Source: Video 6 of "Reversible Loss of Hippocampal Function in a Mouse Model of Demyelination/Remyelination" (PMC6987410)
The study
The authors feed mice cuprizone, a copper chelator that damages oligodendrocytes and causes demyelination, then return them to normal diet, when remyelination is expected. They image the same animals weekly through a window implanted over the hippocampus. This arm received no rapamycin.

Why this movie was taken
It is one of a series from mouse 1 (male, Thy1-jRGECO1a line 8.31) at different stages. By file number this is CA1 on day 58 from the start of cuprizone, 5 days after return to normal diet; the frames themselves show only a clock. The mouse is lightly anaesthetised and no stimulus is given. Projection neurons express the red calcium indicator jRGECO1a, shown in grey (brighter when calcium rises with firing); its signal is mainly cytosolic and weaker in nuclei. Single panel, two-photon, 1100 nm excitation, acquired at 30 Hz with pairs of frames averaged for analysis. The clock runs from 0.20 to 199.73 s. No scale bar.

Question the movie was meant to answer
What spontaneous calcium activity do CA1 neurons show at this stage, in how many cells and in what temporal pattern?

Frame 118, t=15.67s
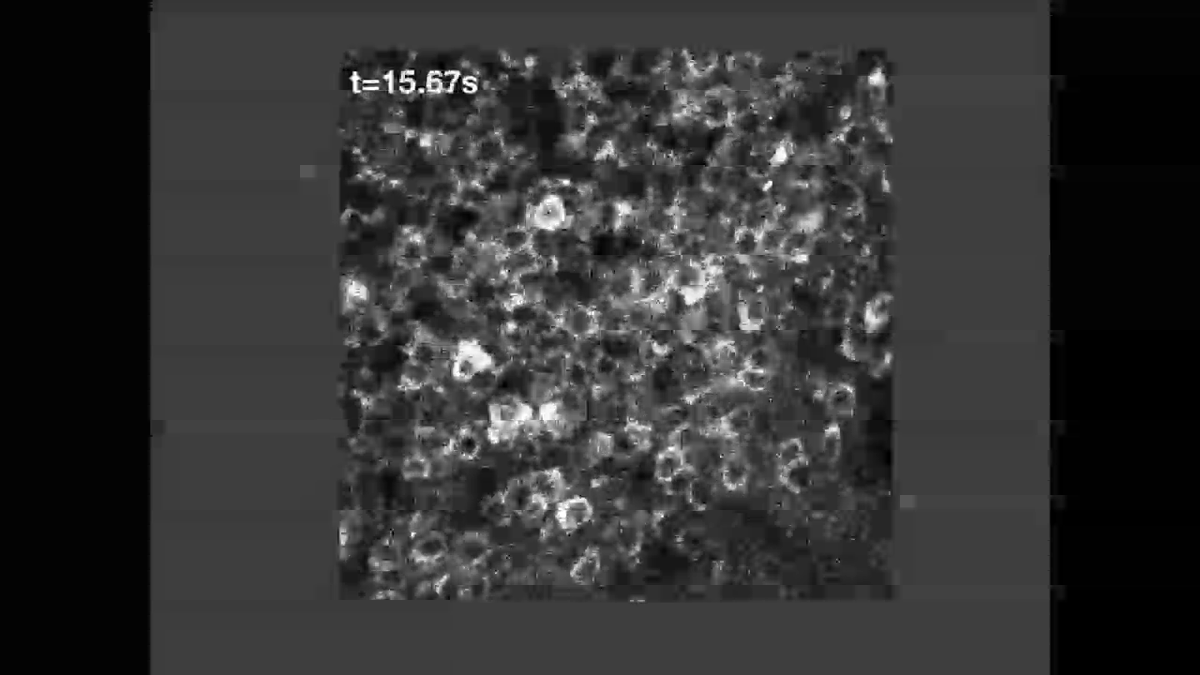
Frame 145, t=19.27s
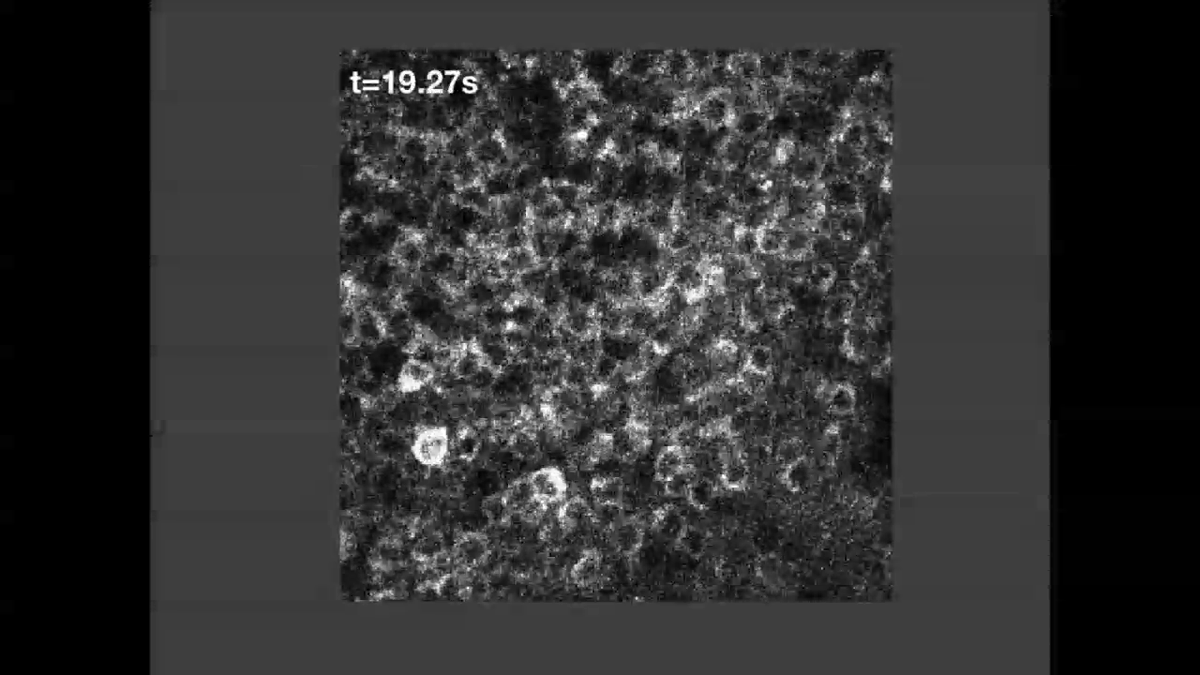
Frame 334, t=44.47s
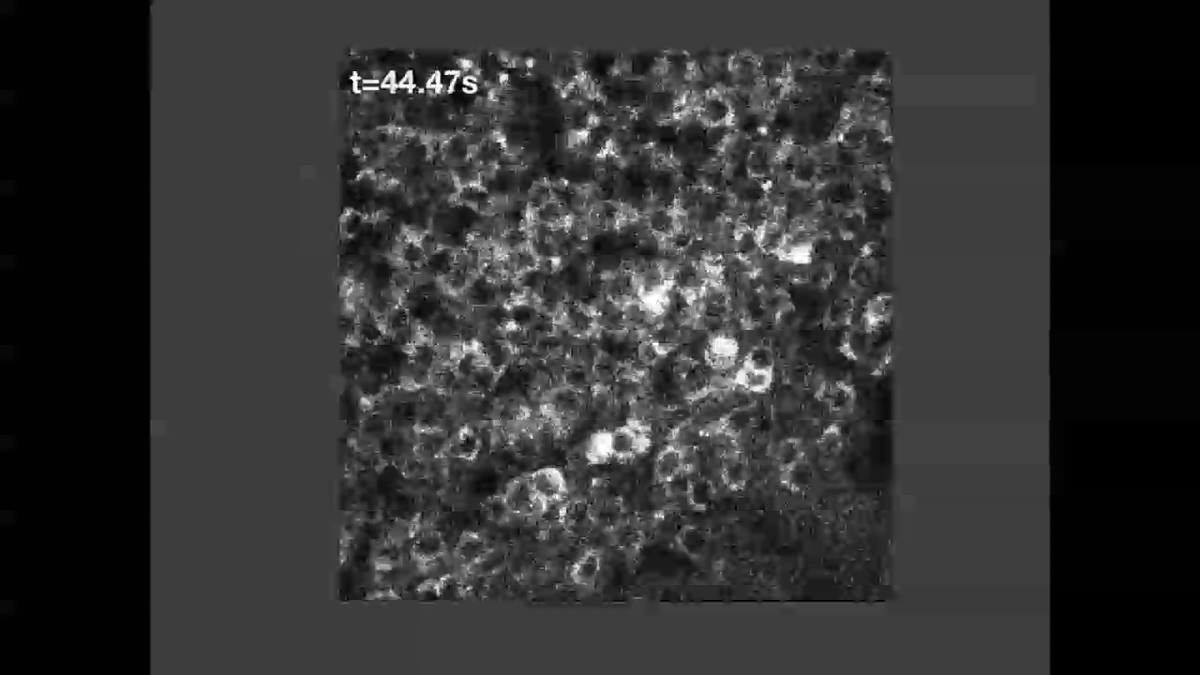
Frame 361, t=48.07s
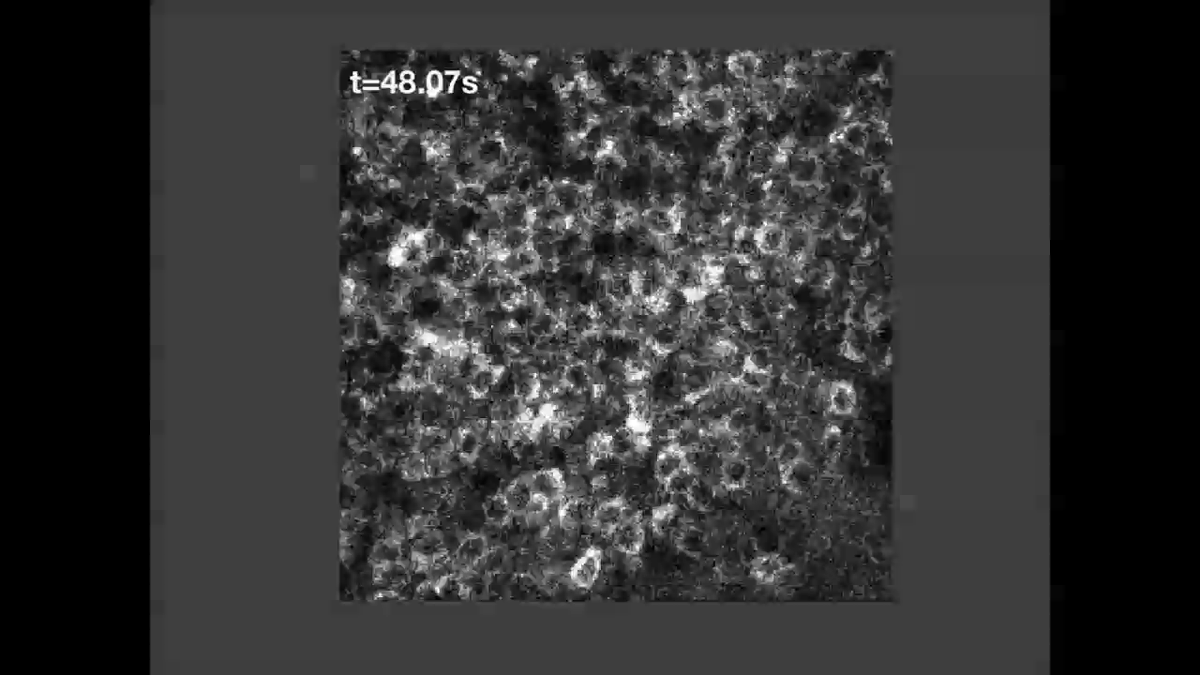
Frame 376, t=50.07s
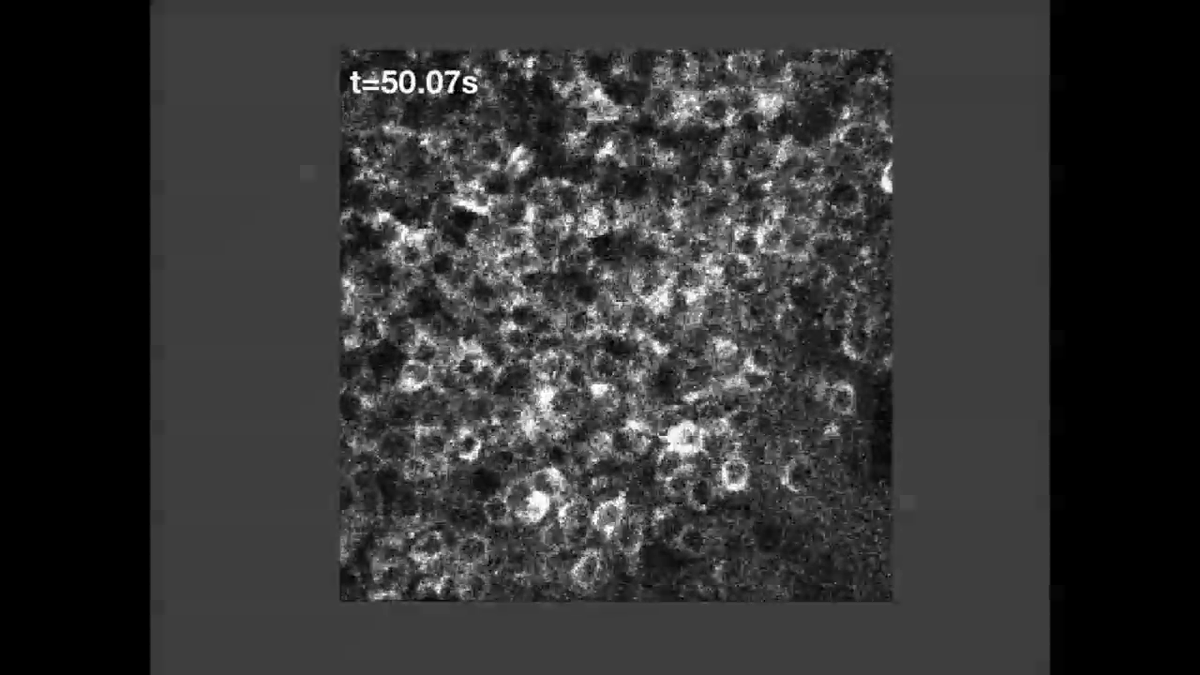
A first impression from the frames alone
Some of the same neurons seem to take part in different abrupt multi-cell starts. The frames show the large upper-central neuron bright at both 15.67 and 138.60 s. The near-top ring-shaped neuron and its upper-right companion are bright together at 104.13 s and again at 114.60 s, although each is also seen bright without the other (near-top cell at 96.93 s, companion at 85.73 s). Part of the group below centre is bright at 15.67 and 114.60 s. With about 15 active cells among some 330 sites (counts from the notes), two events drawing equally from all cells would share under one cell on average, so repeated membership hints at preferred ensembles. This is inference: cells differ in activity, and I matched the brightest cells by position. In other work, hippocampal population bursts reuse neuronal assemblies. If this holds, five days after cuprizone CA1 would retain structured assemblies and not only random recruitment. The notes counted cells per event but never compared who took part.

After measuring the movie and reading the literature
Repeat joiners across CA1 events match chance
In one recording of a mouse hippocampus, neurons join more than one of five multi-cell events no more often than their own activity levels predict (14 shared memberships against 13 expected), apart from one pair of cells that fired together four times and may simply be among the luckiest of about 14,000 pairs.

The first reader saw some CA1 neurons bright in more than one abrupt multi-cell start and inferred preferred ensembles surviving cuprizone. Two tests that claim needs cannot be run: raw 15 Hz data and a field recording are unavailable. The overlap test could be run, and came out against it.

The picture is stable, so a cell at the same place is the same cell. The upper-central neuron brightens at 15.7 and 138.6 s, and the near-top neuron and companion at 104.1 and 114.6 s. But the companion's supposed solo at 85.7 s is followed 0.4 s later by the near-top cell, and both fire again near 142 s: 4 of the near-top cell's 5 transients are joint. The 'group below centre' is mostly different cells. Only 3 of the 5 events stand out by onset count.

Among 227 cells the five events share 14 memberships; surrogates keeping each cell's onsets and each bin's size share 13.0 (6-20, p = 0.43). Four thresholds and three refractory gaps agree. Two cells made to join all five events would have been detected in 12 of 12 trials; a lone pair, or sharing limited to two events, would not be excluded. The 104-114 s overlap first gave p = 0.007, but one soma had been counted twice.

Evidence against my reading: onset counts are over-dispersed, and a trace component exceeds its null even without the busiest epochs (5.24 vs 4.34). It mostly follows picture sharpness (r about 0.65) and sub-threshold signal; for transients alone with epochs removed it is below null. A small remainder, seen also in smeared onsets, is unexplained. Shared slow drive is possible but untested.

The pair is the residue. Its correlation (0.36) exceeds every circular shift and rests on the four joint events; jitter gives p = 0.0006. Yet it was chosen by eye, ranks second of 14,425 pairs, and control Video 5 holds a stronger one. No other cell joins three of its four joint times. A link to remyelination is untested.

Of 5 other CA1 movies, 1 (pre-diet Video 1) reached p = 0.02 uncorrected. The source paper reports rates and bursts, with no co-activity analysis in the text or the CA1 figures viewed. The nearest paper opened, PMC8016109, finds anaesthesia decorrelates CA1, consistent with this. The conclusion covers five events in one 200 s movie of one mouse at 0.4 s sampling.

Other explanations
1. One genuine recurrent pair (near-top and companion, 106 px apart; about 38 µm if the 20 µm bar of Supplementary Fig. 3 applies). For: 4 of 5 onsets shared; trace r = 0.36 vs largest circular shift 0.21, and 0.01 without the four joint events; ±4 s jitter p = 0.0006; fast-filtered component with epochs removed peaks at 781, 859 and 1063, though at null size (3.95 vs 3.98). Against: p-values are post hoc; rank 2 of 14,425 pairs; 2 pairs below 1e-4 vs 0.34 in surrogates (97.5th percentile 2); smallest p in the movie reached by 7% of surrogates; a stronger pair (1.2e-5, 0 of 200 surrogates) in control Video 5. About 30% truly coupled.
2. A larger preferred ensemble re-used across events. For: Video 1 p = 0.02; 781-859 and 859-1189 share 3 each. Against: all overlap tests; 0 shared for 118-859 and 859-1039; at the pair's four joint times, 0 other cells join three or more and 5 join two or more vs 3.1 expected (p = 0.18). About 7%.
3. Duplicate sites or cross-talk: shown to inflate 781-859; cannot make the 106 px pair.
4. Drift or wrong neighbours: excluded for the named pair and upper-central cell; the 'group below centre' is mostly different cells.
5. Compression faking simultaneity: it does shape the slow trace component, but onset counts correlate weakly with sharpness (r = 0.2) and the pair's rings and decays look normal. Unlikely for the named events; timing is limited to 0.4 s.

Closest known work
Nearest: PMC8016109 (opened by keyword). Two-photon CA1 imaging under isoflurane and other anaesthetics; anaesthesia decorrelates CA1 and fragments it into more diverse microstates, mildly under isoflurane. Same: anaesthetised CA1 population structure. Differs: no cuprizone, no event-by-event overlap test in the passages read. Consistent with the weak recurrence here.
PMC8964694 (opened by keyword): data descriptor of those recordings.
PMC12517686 (opened by keyword): awake CA1 synchronous ensembles against jittered spikes at about 25 ms, far finer than 0.4 s.
PMC6987410: source paper, opened.
A check returned no cuprizone paper on CA1 ensembles. Awake re-use of CA1 assemblies (Malvache and colleagues) is recalled only; a check did not return it.
Left as new: nothing established; one unproven cell pair.

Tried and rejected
- My first account of the trace component (46-54 s epoch plus the 138.6 s event) failed when both were removed; replaced by mainly compression sharpness and slow drift, not fully.
- Overlap in 0.8 s bins, 12 largest bins, two phases: p = 0.21 and 0.95.
- One-bin overlap of 12 top bins: 18 vs 32 expected, below chance; its implant control was insensitive, so dropped. A refractory null was then run on the five events.
- Brightness membership: 11 shared; circular shifts 2.0, but these ignore event size; size-and-rate scaling 12.2.
- Distant-pair correlations: mean 0.0031 and 85 pairs above 0.25 vs 0 and 45.5 under shifts (97.5th percentile 59), maximum within null; not separated from sharpness.
- Pair counts J2: p = 0.49, 0.76. Pairs with p < 0.001: 5 vs 4.3 in this movie; Video 4 shows 7 vs 2.0 (97.5th percentile 5).
- Same cells across days: not attempted, fields differ.
- Not possible: field recording, raw 15 Hz data.

